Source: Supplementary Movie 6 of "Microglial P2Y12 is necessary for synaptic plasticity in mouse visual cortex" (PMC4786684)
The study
The authors ask whether microglia, and their purinergic receptor P2Y12, take part in experience-dependent plasticity in the visual cortex of adolescent mice. They disrupt P2Y12 genetically or with drugs and image microglia in the living brain.

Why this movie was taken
A small laser injury was used as a test of whether systemically given P2Y12 inhibitors act on microglia inside the brain. This mouse received ticagrelor (10 mg/kg, i.p.); companion movies show saline and another inhibitor, clopidogrel. In vivo two-photon imaging of an anaesthetised mouse, presumably CX3CR1-GFP/+, in which microglia are green. In these experiments the blood vessels were labelled with rhodamine dextran (red) to check that they were not damaged; whether the yellow in this file is that dye is unsure. The ablation was a 3–4 s point scan at 780 nm. Single panel, 12 frames, one every 5 min for 1 h; no clock or scale bar printed.

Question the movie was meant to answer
How do microglia and their processes behave around a laser injury in a ticagrelor-treated mouse, and over what time?

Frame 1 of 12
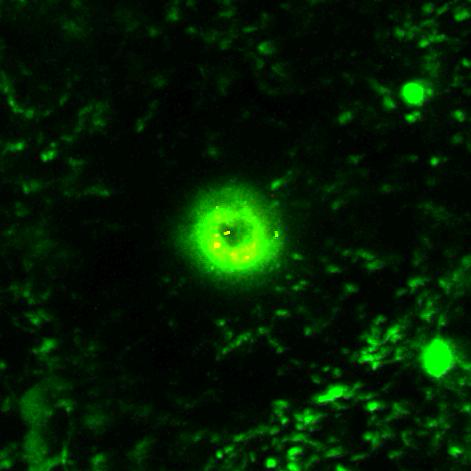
Microglia, the resident immune cells of the cortex, each hold a territory that they survey by extending and retracting fine processes while the soma stays put. When a cell nearby is damaged, it spills ATP, which is degraded to ADP. From other work, microglia sense this ADP largely through P2Y12, a Gi-coupled receptor that steers process tips up the nucleotide gradient until they wall off the injury, typically within tens of minutes. Ticagrelor blocks P2Y12 but is thought to enter the brain poorly, so the test is whether a systemic dose reaches these receptors well enough to blunt that convergence.

The laser has already injured the tissue: a glowing ring with a dark core marks the lesion, and its smooth halo is most likely autofluorescence from heat-damaged tissue rather than GFP in microglia. Two microglial somata lie in the plane on one side, well away from the lesion. Their processes, and those of cells centred outside this plane, appear as short fragments because the optical section cuts through them. These fragments are scattered, denser near the larger soma and sparse around the lesion, with no ring of tips converging on it. The microglia therefore appear to be at or near their pre-response state, though one frame cannot show motion.

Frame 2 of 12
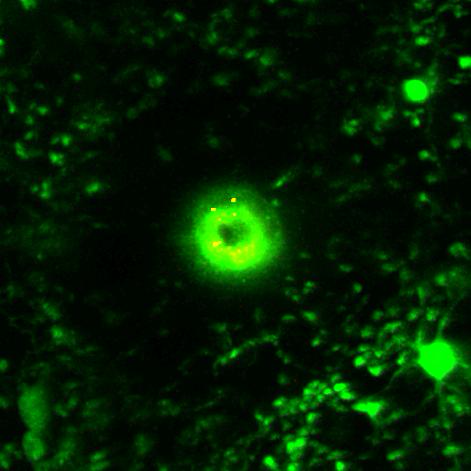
Microglia near the injury may be starting to reorganise their processes, but they have not yet reached it. Between the larger soma and the lesion, and in the cluster below, the thin, streaky process fragments of five minutes ago have become rounder, brighter and more distinct. These are probably swollen process tips. In other work, such bulbous endings form on branches extending toward ATP or ADP, as actin and membrane are delivered to the advancing tip. If so, some injury signal is still getting through despite ticagrelor.

Part of the change is probably a small shift in focus, since the same soma now looks larger and shows primary branches radiating all round, not just toward the wound. Both somata hold their positions, so any response is in the processes. The zone next to the lesion remains sparse, with no tips at its edge, and the glowing ring, if anything slightly smaller, fits damaged tissue rather than arriving microglia.

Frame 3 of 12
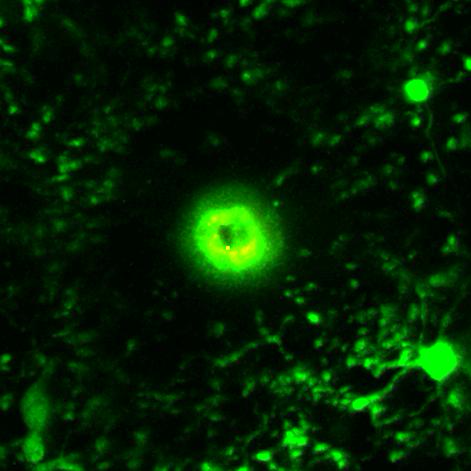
Microglial processes have begun to advance on the injury, though their tips are still far from it. On the side away from the larger microglia, a crowd of small fragments has filled tissue that was almost empty ten minutes ago, and its inner margin has moved lesionward. Below the lesion, the densest band of fragments also lies nearer the wound than five minutes ago, by most of a lesion radius. Inward movement on separate sides of one centre fits tips climbing a shared nucleotide gradient, so ticagrelor has not abolished guidance. These processes probably belong to cells centred outside this plane.

The larger microglia also appears to favour its injured side. Two stout primary processes run from its soma there, and one ends in a bright swelling that, five minutes ago, was joined to the cell by only a faint strand. Cytoplasm and membrane are probably being moved into these branches. A focus shift could contribute, since the smaller microglia also reveals a long branch that does not point at the wound.

The fragments nearest the lesion have barely moved, although one has brightened, and the tissue right around the lesion is still sparse. Both somata stay put.

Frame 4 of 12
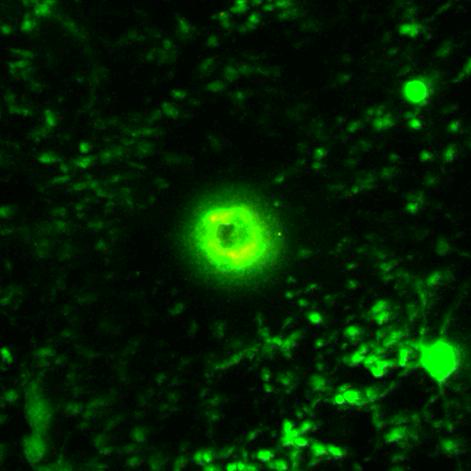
Microglial processes are closing on the lesion as a loose front while the larger microglia mostly rearranges itself. On the far side, the inner margin of the fragment crowd has come in again, and many fragments are now elongated, as advancing processes would be. Below the lesion, the densest band has moved in by almost another lesion radius. In other work, process fronts approach a laser injury at about 1.2–2.6 µm per minute (PMC6513965), or roughly a soma width in five minutes, and the step here is similar. A focus change would not shift fragments toward the lesion from different sides at once.

Within the lower part of this front, one branched process has become brighter and fuller and carries side arms, two of them pointing toward the wound. The bright fragment nearby has not advanced.

The larger microglia is redistributing cytoplasm along its injured-side branches. The swelling on its lower branch lies slightly farther from the soma with a small bead beyond it, while the stalk behind has faded, and the upper branch looks lumpy. Branches tilting out of the optical section could look the same, and the smaller cell's long branch has vanished too. At fifteen minutes no tips touch the lesion, but directed guidance is plainly working.

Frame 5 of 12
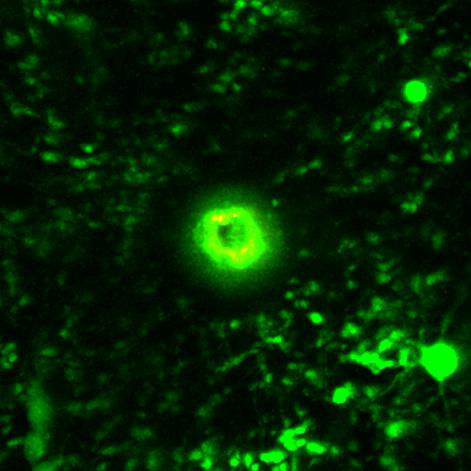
Microglial processes keep converging on the wound, and their front is now visible on two sides. On the far side, a faint column of fine fragments lies just under three lesion radii from the lesion's centre, closer than five minutes ago. Below the lesion, fragments have moved in to about two and a half radii. The branched process there has lost one arm, but its lesionward arms have become a broader tuft of fine strands, as expected of a branch sprouting tips toward the source. The bright fragment nearby has stayed put, so not every process takes part.

The larger microglia is gathering cytoplasm into thick swellings along its injured-side branches, without reaching the wound. On its lower branch, the swelling and the bead beyond it have become one brighter body trailing a thin stalk. The upper branch's lumps have joined into a broad, bright plate. The branch may simply have come back into the optical section, but flow of cytoplasm into it would look similar. Rounded profiles have also enlarged in the cluster below it and in another on the upper edge of the field, well behind the front.

Both somata hold position. At 20 minutes the tips are still in transit, so motility and guidance both persist under ticagrelor.

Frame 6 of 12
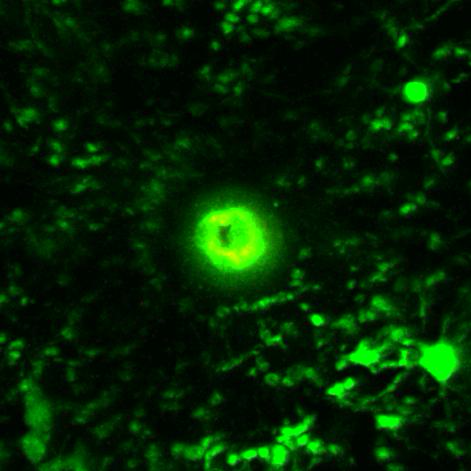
Microglial process tips are arriving beside the lesion from below. A row of bright beads now lies just beyond the lesion's halo, across the direction of the wound. It sits about half a lesion radius farther in than the fragments there five minutes ago, continuing their steady approach, so it is most likely the leading edge of the front, with tips drawn up abreast. A single process swinging alongside the lesion could look similar. On the far side, the faint column of fine fragments has also moved inward and grown denser, to about two and a half lesion radii from the centre.

The larger microglia keeps swelling and reshaping its injured-side branches, but these still have not carried their tips to the wound. Its upper branch has drawn its broad plate into a compact, bright body with short arms. The lower branch's swelling has become two-lobed and shifted only slightly, while a stalk running toward it has thickened again. Cytoplasm is probably flowing into these branches and being held there.

The bright fragment nearby is almost stationary, both somata hold position, and the lesion ring is little changed. At 25 minutes, tips border the lesion below but do not enclose it.

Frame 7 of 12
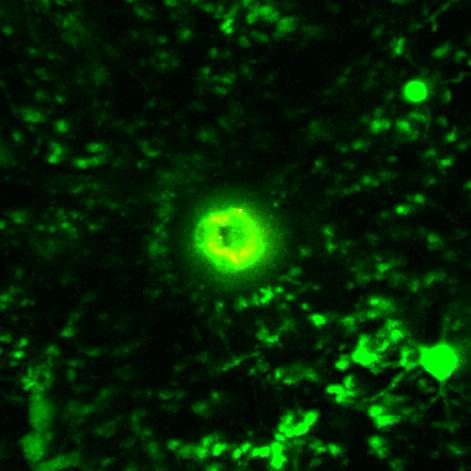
Microglial processes now border the lesion on two sides. On the far side, the loose column of fragments has moved up to about two lesion radii from the centre and become brighter, still advancing but in smaller steps than before. Beneath the lesion, the row of beads has rearranged into a brighter, lumpy cluster at the same distance. The signal there has increased, so these tips have arrived and are staying, probably remodelling or bundling together.

The larger microglia is opening its swollen branch ends into lobed, curled shapes without carrying them closer to the wound. Its compact upper body now has an arm looping back toward the soma, the lower swelling has become a curved, several-lobed body in nearly the same place, and a bright profile in the cluster below looks cup-shaped. Actin-driven ruffling or folding of these enlarged endings is a plausible cause, although sections through a curved sheet would look similar. Thin branches have also reappeared on the cell's far side, so it is not fully polarised toward the injury.

Both somata stay put, and at 30 minutes no continuous front encloses the injury.

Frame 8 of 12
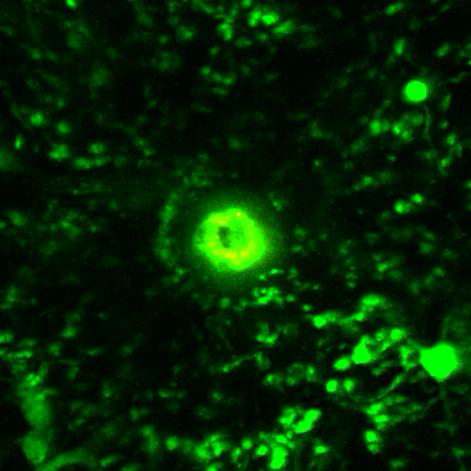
Microglial processes are assembling a partial front around the lesion, mainly on the side away from the larger microglia. The column of fragments that has been moving in there has taken a smaller step, brightened, and joined into a grainy arc that curves around the halo, with a dark gap still between them. The arc's inward travel and granular texture show that it is made of fine process tips rather than a border of damaged tissue; they probably belong to cells centred outside this plane. Its advance is now clearly slowing, so the tips appear to be reaching a stopping distance of a little under two lesion radii from the centre, about where those below the lesion already stand.

On the near side, the cluster beside the halo holds its place, and a strand now links the stationary bright fragment to a thicker branch behind it, so it is probably a process ending that has stalled. The larger cell's lower swelling has resolved into two rounded bodies without net advance. Both somata stay put, and at 35 minutes the enclosure remains incomplete.

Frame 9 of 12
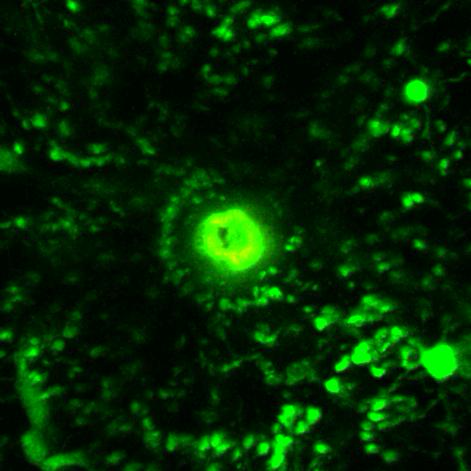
Microglial processes are widening their enclosure around the lesion on more than one side. The grainy arc on the far side has filled in toward its upper end, and small fragments have appeared just inside it. Below the halo, the near-side cluster has spread into a beaded band reaching toward the arc, and a small new cluster sits on the flank facing the larger microglia. Fragments gathering in several places around one centre fit tips following a shared injury signal better than a focus shift. The arc itself has scarcely moved inward, so growth is now mostly by more tips joining at the same distance. A longer beaded strand behind the arc, now more continuous, may be a branch supplying it, and farther out on that side a bright body has begun to show at the edge of the field, perhaps another microglial cell coming into the plane.

The larger microglia still contributes little visible advance: one of its two rounded bodies has faded, the other stays put, and the strand behind the stalled ending is no longer continuous. Both somata hold position. At 40 minutes the front remains open on the upper side facing the smaller cell, and a dark gap still separates most of the arc from the halo.

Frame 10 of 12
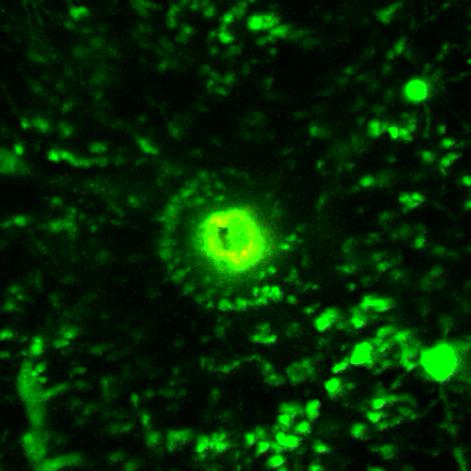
Microglial processes are consolidating the enclosure rather than moving further inward. Scattered fragments now bridge the lower end of the far-side arc and the beaded band beneath the lesion, making a looser but more continuous crescent. This fits tips from several cells settling at a similar distance from a shared source. The small cluster on the flank facing the larger microglia has also spread a little toward the halo. The dark gap inside the arc persists, however, and the upper side toward the smaller cell has only faint specks, so the tips are still short of sealing the injury.

The larger microglia keeps remodelling without advancing: the loop beside its soma has become an irregular mesh, the swollen body beyond it is more compact, and the stalled ending has thickened in place. Local actin turnover and cytoplasmic flow probably continue there with little net extension. Both somata hold position. At 45 minutes, the tips have kept nearly the same distance from the lesion for about ten minutes, so the response has stopped short. That could reflect partial P2Y12 block in the final approach, or a zone of damaged tissue that tips do not enter.

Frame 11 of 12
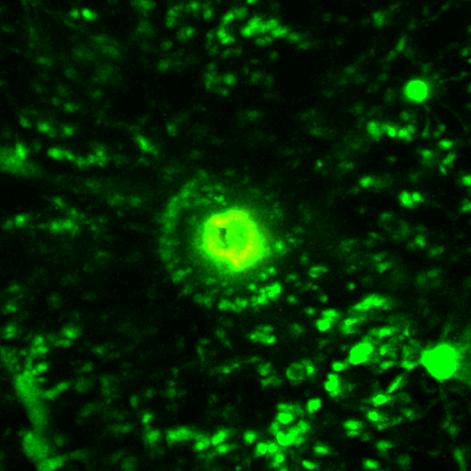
Microglial processes are holding and thickening their partial enclosure instead of closing it. The far-side arc is slightly denser, especially along its upper half, where fragments are also gathering between it and the halo. The beaded band beneath the lesion has brightened at the end nearer the larger microglia. Neither has moved noticeably inward, and a dark gap still separates most of the arc from the halo. Tips probably keep joining at about the same distance, either because guidance is weak there or because the gap holds damaged tissue they do not enter. On the flank facing the larger microglia, the small cluster has given way to one rounded body against the halo with a few specks beyond, so a tip may have reached the lesion's edge there. The side toward the smaller cell remains open.

The larger microglia continues local remodelling: the mesh beside its soma has broken into separate pieces, a short spindle-shaped branch segment now stands out below it, and the stalled ending has become two-lobed in place. Changes in focus could contribute. Both somata stay put. At 50 minutes, process motility persists, but the front has nearly plateaued.

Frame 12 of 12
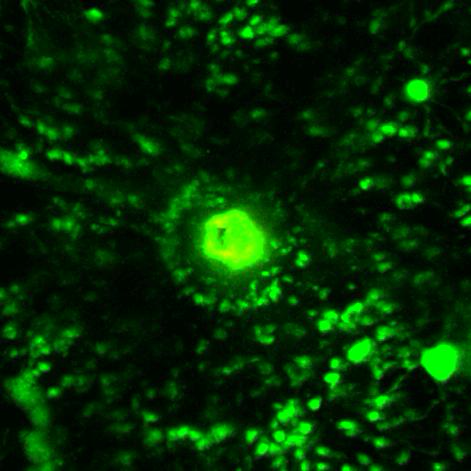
Microglial processes end the series still holding a loose, incomplete enclosure. Beneath the lesion, the bright end of the beaded band has broken into smaller pieces, some nearer the halo. A compact two-lobed profile has appeared on the flank facing the larger microglia, so tips probably still come and go there. The far-side arc is hardly tighter: its lower half looks fainter and more diffuse, the dark gap persists, and the side toward the smaller cell remains open. Tip turnover or focus could explain the fading. The bright body at the far edge of the field has grown stronger still, perhaps a further microglial cell entering the plane.

The larger microglia has a thin strand where the spindle-shaped segment lay, while its swollen body and the stalled two-lobed ending remain; that ending now lies slightly farther from the lesion than at 10 minutes. Both somata hold position.

Over 55 minutes, the processes advanced from about 10 minutes, slowed by 25–35 minutes at nearly two lesion radii from the centre, and then mostly thickened. In the companion saline movie the front starts at a similar time but goes on to pack against the lesion all round by about 40 minutes. Guidance under ticagrelor is therefore not clearly delayed; what is missing is the final approach. Partial P2Y12 block would fit, but one mouse each cannot separate it from lesion size or depth.

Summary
Microglia survey the cortex with motile processes while their somata stay put. From other work, injured cells release ATP, and its product ADP acts on P2Y12 to steer process tips toward the damage.

Here the laser lesion is present from the start, with no tips gathered around it. From about 10 min a loose front of process fragments moves inward on the far side and below, covering up to a lesion radius or more in five minutes at first. It reaches the lesion's surroundings below by 25 min and slows on the far side at 30–35 min, where it condenses into a grainy arc. These are probably tips of microglia centred mostly outside the plane. The enclosure spreads to more sides by 40–45 min, then thickens with little further advance. At 55 min it is still loose, standing nearly two lesion radii from the centre on most sides and open toward the smaller microglia. The larger in-plane microglia swells and reshapes its branches without visible advance. Both clearly in-plane somata hold position. Motility and guidance persist, while the final approach is incomplete.

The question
In this ticagrelor-treated mouse, microglial processes do converge on the injury, from about 10 min (frame 3), and stop short of it from 25–35 min (frames 6–8). More tips join until about 45–50 min, but the ring does not close by 55 min (frame 12). The somata do not migrate.

In the companion saline movie, the front sets out at a similar time and ends packed against the lesion all round by about 40 min. In the clopidogrel movie tips also reach the lesion, whereas in the P2Y12-knockout movie no inward front forms. The ticagrelor response is thus intermediate: neither clearly late nor abolished, but halted at a distance. In later work on P2Y12-knockout mice in vivo, processes moved toward a laser injury, paused about 40 µm from its centre and closed only slowly (PMC7769883). The standoff here resembles that and fits partial P2Y12 block, so a drug effect inside the brain. One movie per condition cannot prove it, and lesion size, depth and scale may differ. Repeated lesions, more mice and volume imaging are needed.

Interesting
1. Tips gather at a standoff, with a dark gap persisting inside the far-side arc (frames 8–12), unlike in the saline movie. They may be stopping at damaged tissue, or guidance may fail close in. The gap is clear; its cause is uncertain. Volume imaging with a dead-cell dye and an extracellular ATP sensor, with and without drug, could separate these.

2. The larger microglia builds swollen, lobed endings that barely advance (frames 4–12) while neighbours' processes converge; one bright ending even shifts slightly away from the lesion. It may deliver cytoplasm without effective steering, or be engulfing debris. I am moderately sure of the swellings, less of their cause, because sectioning alters their shape. An actin reporter, lysosome label and fast z-stacks would help.

3. The lesion itself changes: between frames 1 and 12 its bright area shrinks by about a quarter and its dark core largely fills. Damaged tissue may be collapsing or its fluorescence changing; drift is possible. Lesions in GFP-negative mice, with spectral imaging, would test whether microglia contribute.

